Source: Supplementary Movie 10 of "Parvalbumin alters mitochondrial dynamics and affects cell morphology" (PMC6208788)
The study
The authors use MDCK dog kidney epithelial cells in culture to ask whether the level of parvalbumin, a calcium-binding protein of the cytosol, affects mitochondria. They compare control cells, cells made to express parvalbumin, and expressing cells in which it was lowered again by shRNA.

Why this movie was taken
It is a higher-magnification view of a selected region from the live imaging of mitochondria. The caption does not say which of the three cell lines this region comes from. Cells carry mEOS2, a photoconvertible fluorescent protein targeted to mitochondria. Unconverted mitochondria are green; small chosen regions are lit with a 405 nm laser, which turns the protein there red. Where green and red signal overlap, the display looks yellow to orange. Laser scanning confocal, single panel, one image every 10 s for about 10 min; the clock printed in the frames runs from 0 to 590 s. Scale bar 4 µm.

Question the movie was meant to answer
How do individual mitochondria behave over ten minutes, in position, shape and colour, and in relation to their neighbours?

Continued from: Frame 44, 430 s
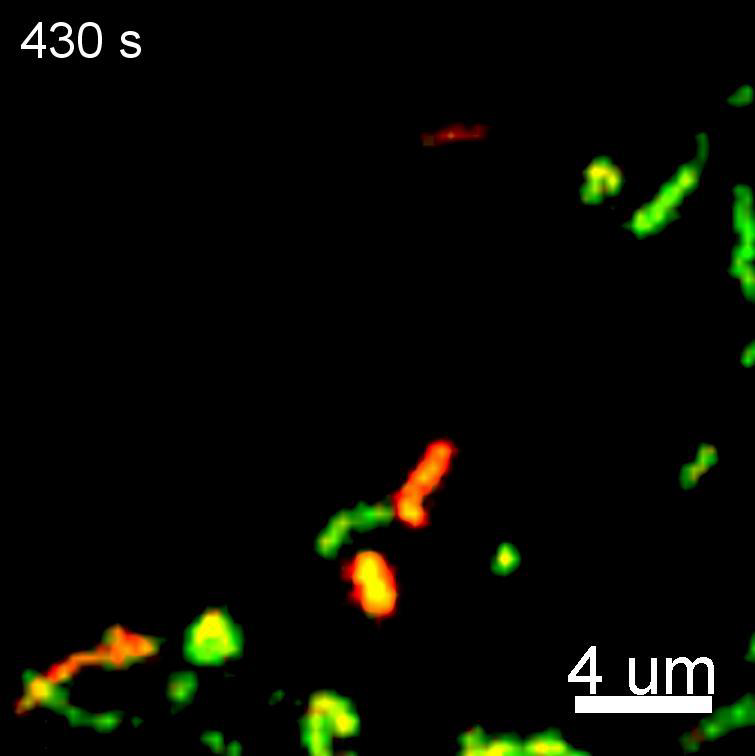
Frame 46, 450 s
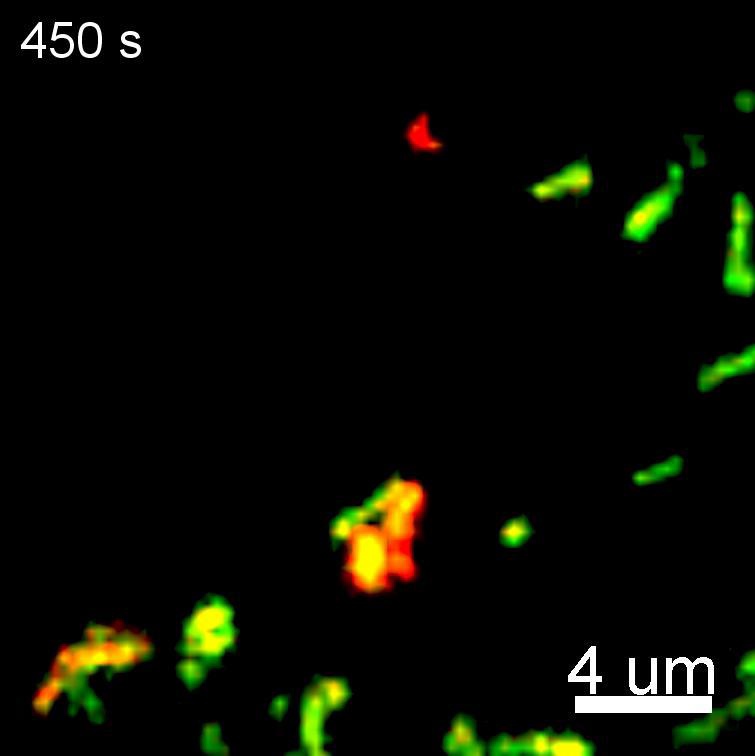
The three converted pieces' separation now partly reverses: the larger slender daughter slides back about 1.6 µm, touches the swollen body end-on at 440 s and lies along its flank by 450 s. The swollen body also shifts nearly 1 µm toward it, so both were probably drawn together or share a track. Both were converted at the start and carry nearly the same mixture, so mEOS2 cannot report exchange between them; the swollen body only looks less converted because it is thicker. The unconverted strand swings alongside and overlaps the slender one's outer end, where mixed signal may be superposition.

The fast daughter gains unconverted mEOS2 along much of its length as the thread at its rear shortens. This fits fusion, but the thread could have slid beneath it. The rounded neighbour joins or overlaps a small unconverted bead.

The smaller slender daughter gathers from a faint thread into a compact crescent, concentrating its converted protein. Farther out, the outer mitochondrion uncurls, while the rod brings its thin tip up to the faint scrap that has lain there since about 380 s and draws away from it by 450 s.

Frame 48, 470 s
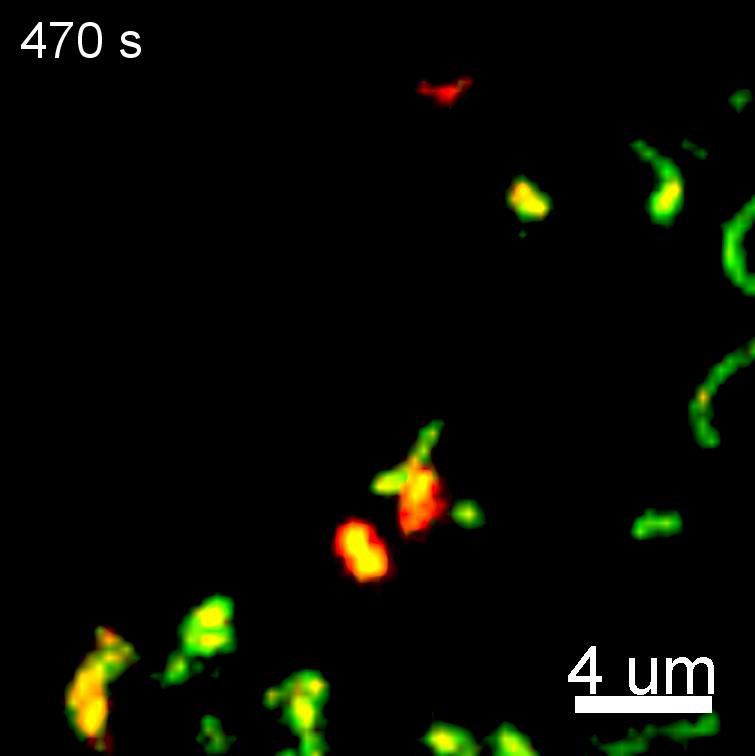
The pairing of swollen body and larger slender daughter now ends: they begin to part by 460 s and are about half a micrometre apart at 470 s, each with its former size and shape. That supports contact or tethering over lasting fusion, though with both converted a brief fusion would leave no trace. The unconverted strand stays across the slender one and by 470 s extends a thin unconverted tip beyond it. Its arms hold little converted protein, so this is crossing or a fusion only just starting. A small unconverted bead, still until 460 s, then runs about 1.5 µm toward the slender daughter and stops just short, probably motor-driven.

The fast daughter shortens and thickens with both mEOS2 forms through most of its body, now with a larger unconverted share than at any earlier time, and the thread at its rear is no longer distinct. This strengthens fusion, though complete overlap would look similar.

Farther out, the rod bends and draws out a thin new tail beside the faint scrap, which stays where it was. The outer mitochondrion rounds up, and the smaller slender daughter stretches at 460 s, then partly contracts, advancing about 1.4 µm overall.

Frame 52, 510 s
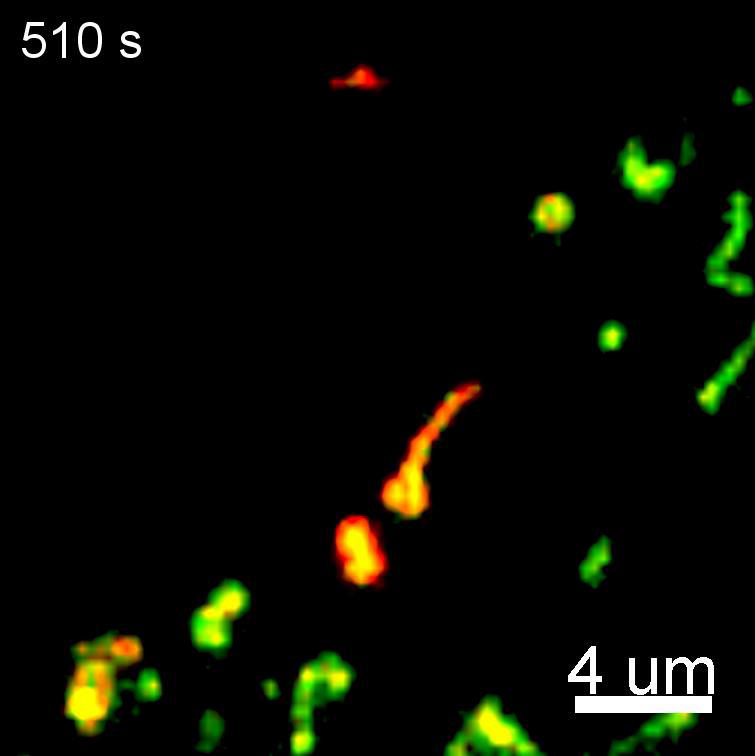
The larger slender daughter has now probably fused with the unconverted strand, the clearest matrix mixing so far. Both strand arms hold mostly unconverted protein at 470 s; the tip takes on converted mEOS2 from 480 s, and by 490 s both arms carry it. By 510 s they form one mixed thread about 4.5 µm long, and no separate unconverted strand re-emerges. The slender organelle had kept almost only converted protein since 10 s, so this step is not background. Mitofusins and OPA1 are the likely machinery. The joined organelle then draws out its tip by about 1 µm in 10 s, as a motor pull would do. The swollen body beside it stays separate.

The small bead that had stopped there departs, running about 6 µm in 20 s before stalling. The smaller slender daughter also runs, about 2 µm by 480 s, then nearly stops.

The fast daughter's rear thread reappears at 480-490 s with both labels, then retracts; this favours fusion with the thread it met at 430 s, although its front stays richer in converted protein. Farther out, the outer mitochondrion curls into a rounded, perhaps ring-like body.

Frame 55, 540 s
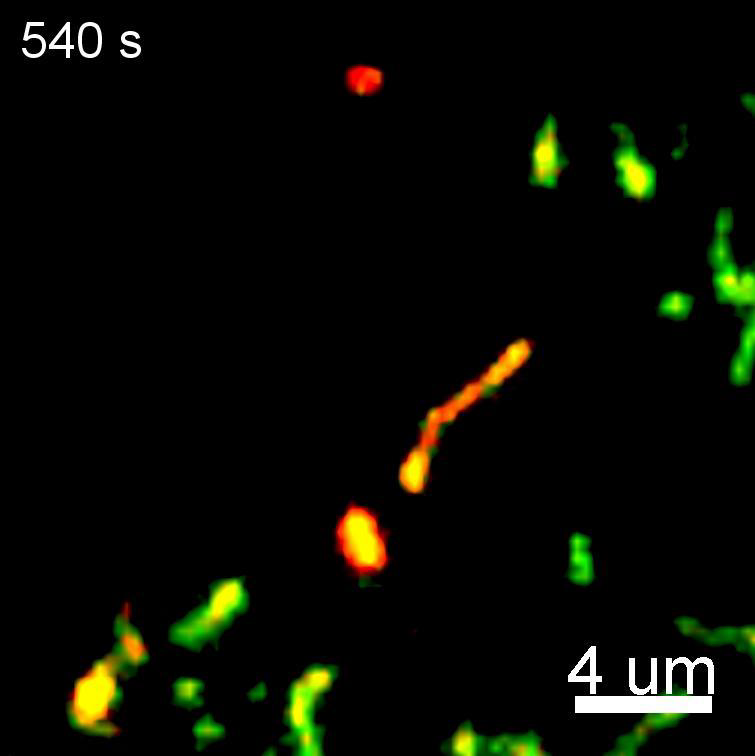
The newly joined mitochondrion now stretches and travels as one organelle, strengthening the case for matrix fusion. Its tip advances about 1.3 µm by 520 s and 0.7 µm more by 530 s, then stops, while its thick rear thins and follows only slightly. At 520 s the link behind the leading segment almost vanishes, but it is continuous again by 530 s, so this was a reversible stretch or brief focus loss, not division. Both mEOS2 forms now reach the tip and no unconverted strand re-emerges. The swollen body stays behind, separate.

The fast daughter swings out a thin arm that looks richer in converted protein than its body, but thin parts always look so here because their weaker unconverted signal drops out; at equal brightness arm and body hold similar mixtures. This fits one continuous matrix, still well mixed since about 470 s.

The smaller slender daughter flattens, then rounds up in place. Farther out, the curled mitochondrion opens by 520 s and then moves about 1.5 µm after 530 s, so curling was reversible. The stalled small bead resumes outward, about 2 µm after 520 s, probably as motors re-engage.

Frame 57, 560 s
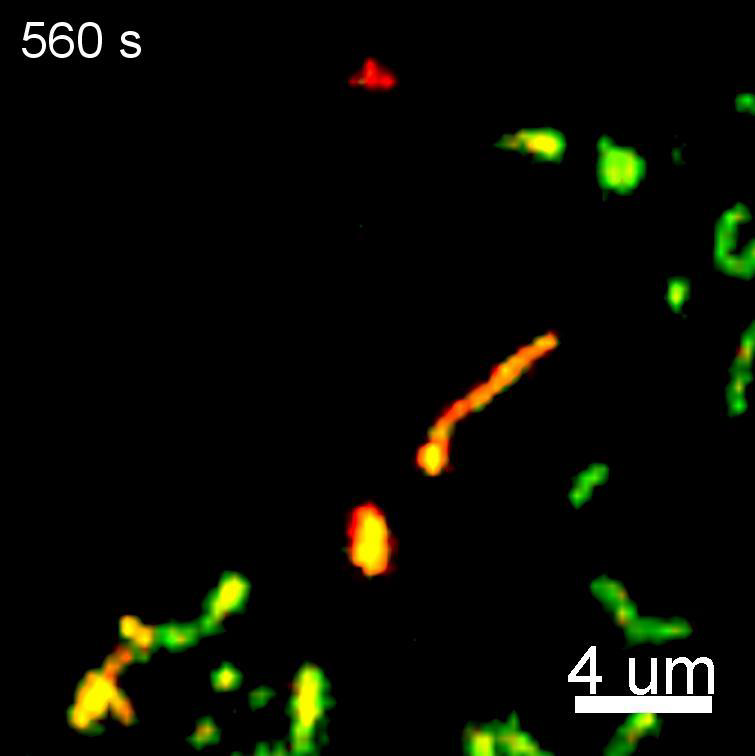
The newly joined mitochondrion keeps moving as one organelle, with both mEOS2 forms still mixed along it, which further supports matrix fusion. Its tip holds until 550 s while the link to its rear bead thins to a thread. By 560 s the link is thicker, the bead smaller and the tip nearly 1 µm farther on, so the rear probably feeds matrix forward and is towed along; this was another reversible pinch, not division.

The fast daughter's arm and the rounded neighbour now reach each other: the neighbour extends a thin strand by 550 s, and by 560 s they meet end to end. Converted mEOS2 stops sharply near the junction, so this is docking or very early fusion.

A short unconverted mitochondrion, still until 550 s, turns and runs about 2 µm in 10 s, at motor speed. A nearby unconverted tubule slides in, then bends into a V. Farther out, the outer mitochondrion swings sideways, looking beaded only at 550 s. The swollen body and smaller slender daughter stay nearly in place.

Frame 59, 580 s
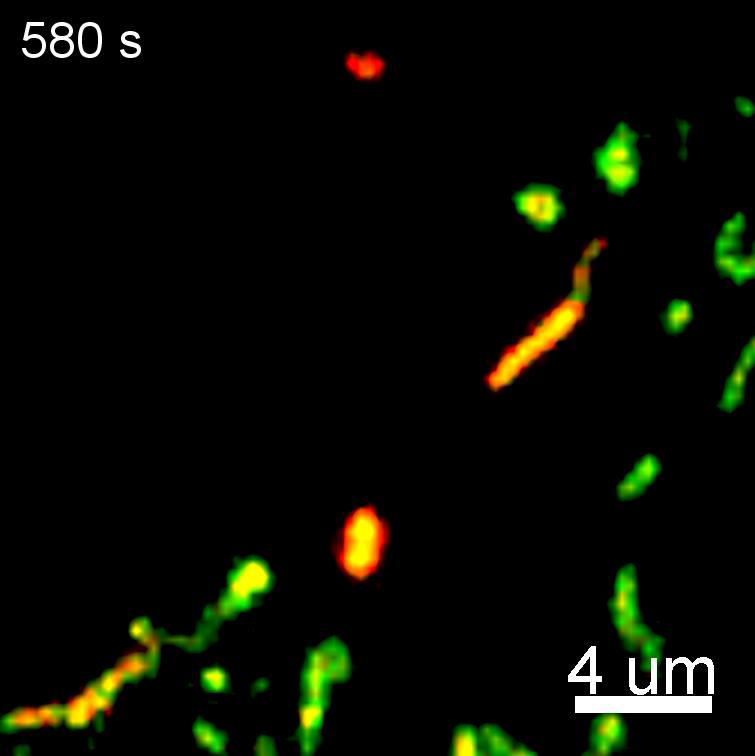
The newly joined mitochondrion now travels fastest as a whole, supporting the idea that its rear is towed rather than cut off. Its tip advances about 1.5 µm by 570 s and a similar distance by 580 s, roughly 0.15 µm/s. The rear keeps pace, and its bead merges into a thick, even rod. A thin leading tubule then draws out and bends, as expected if motors pull at the tip. The smaller slender daughter formed after such a stretch, but this link is intact. Both mEOS2 forms remain throughout.

The fast daughter and its rounded neighbour separate narrowly at 570 s, then touch again through a thin strand by 580 s. The neighbour still gains no clear converted protein, favouring repeated docking over lasting fusion. The daughter uncoils into a thread reaching the field's edge, where uneven labels leave overlap possible.

Farther out, the outer mitochondrion straightens at 570 s, then rounds up about 2 µm from its earlier position. The V-shaped tubule opens. The swollen body stays put.

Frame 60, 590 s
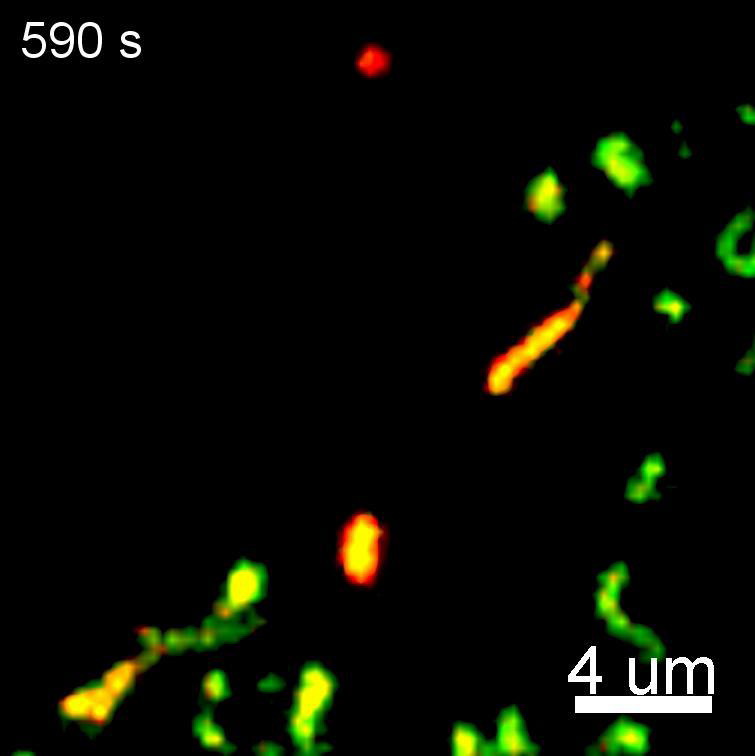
The newly joined mitochondrion abruptly stalls after its 20 s run. Its rear stays in place while the thin leading tubule straightens and gathers a small bead at its tip, with a narrow neck behind it. Motors have probably paused or lost their track. The neck may precede division, but earlier pinches reversed. Both mEOS2 forms remain along its length, still supporting matrix fusion.

The fast daughter withdraws its rear thread by nearly 2 µm into a thick body. It still carries both labels in about the proportions it has held since 470 s, through stretching and folding alike, which suggests one continuous mixed matrix. Its arm still meets the rounded neighbour's strand, which thickens but stays mostly unconverted, so ten seconds of contact has brought no clear matrix exchange.

The smaller slender daughter rounds up, and the swollen body barely moves. Overall, these mitochondria travel in bursts, change shape reversibly and touch often; lasting division and convincing label exchange are much rarer.

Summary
Mitochondria in this MDCK cell probably travel on microtubule motors and are remodelled by Drp1-driven division and mitofusin/OPA1-driven fusion, though none of these proteins is visible. The region matches part of the wide movie of a cell whose parvalbumin was lowered again by shRNA. The laser converted mEOS2 in two neighbouring mitochondria between 0 and 10 s. The thicker one mixed its label along its length and divided by 80 s: its slender daughter ran about 6 µm in 20 s, while the swollen daughter drifted only a few micrometres over the remaining movie. An unconverted strand divided at 230-240 s. The second converted mitochondrion divided unequally at 310 s, its smaller daughter moving outward. That mitochondrion's larger daughter slid back, touched the swollen body at 440-450 s and parted from it by 470 s. It then probably fused with the unconverted strand at 480-510 s, and the joined organelle travelled outward until 580 s. The fast daughter met several neighbours from 170 s, plausibly fused with a small bead near 360-390 s and more convincingly with an unconverted thread at 440-470 s. Most contacts ended without detectable mixing.

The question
Partly answered. Position and shape are clear: mitochondria move in bursts of up to about 0.3 µm/s, pause, and reversibly stretch, bead, curl and round up. Lasting divisions are well supported at 80, 240, 310-340 and 390 s (the long tubule's tip), because the pieces go separate ways. The converted label stays within its lineage through most contacts; the fast daughter's rounded neighbour met it repeatedly from 300 to 590 s and ended with no more converted signal than other unconverted mitochondria. The best mixing is at 480-510 s: the slender organelle's unconverted share, steady and low since 10 s, jumps and stays up to 590 s. The fast daughter's share rises more gradually, from the crowd at 190-300 s onward, and is highest from 470 s. Fusion remains probable rather than proven, because of overlap and because thick organelles look mixed and thin ones purely converted in this display. Two converted organelles cannot report exchange with each other. With one cell and no comparison, the movie cannot show what parvalbumin does.

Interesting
1. Many constrictions reverse (80-90, 190-230, 520-530 s), while few become divisions. Constriction and cutting may be separately controlled, perhaps by calcium. Confidence is moderate, since focus loss mimics gaps. Faster volumetric imaging with Drp1, ER and matrix-calcium reporters would test this.

2. The swollen daughter stays within about 2.5 µm and keeps the same label mixture from 80 to 590 s, so it gained no unconverted partner. It may be anchored or less able to fuse, for instance through low membrane potential; 405 nm damage is another explanation, although the slender organelle converted with it later fused. Confidence is high for the behaviour, low for the cause. TMRM imaging, a tether marker and different laser doses would help.

3. The larger slender daughter had been sliding back, but moved outward by about 5 µm after joining the strand. Fusion might supply motors or adaptors, and transient fusion has been reported to promote mobility elsewhere (cited in PMC3981180), or the strand may already have been engaged on a track. Confidence is low, from one event. Many fusions could be followed with labelled microtubules and Miro/TRAK, comparing speed and direction before and after.

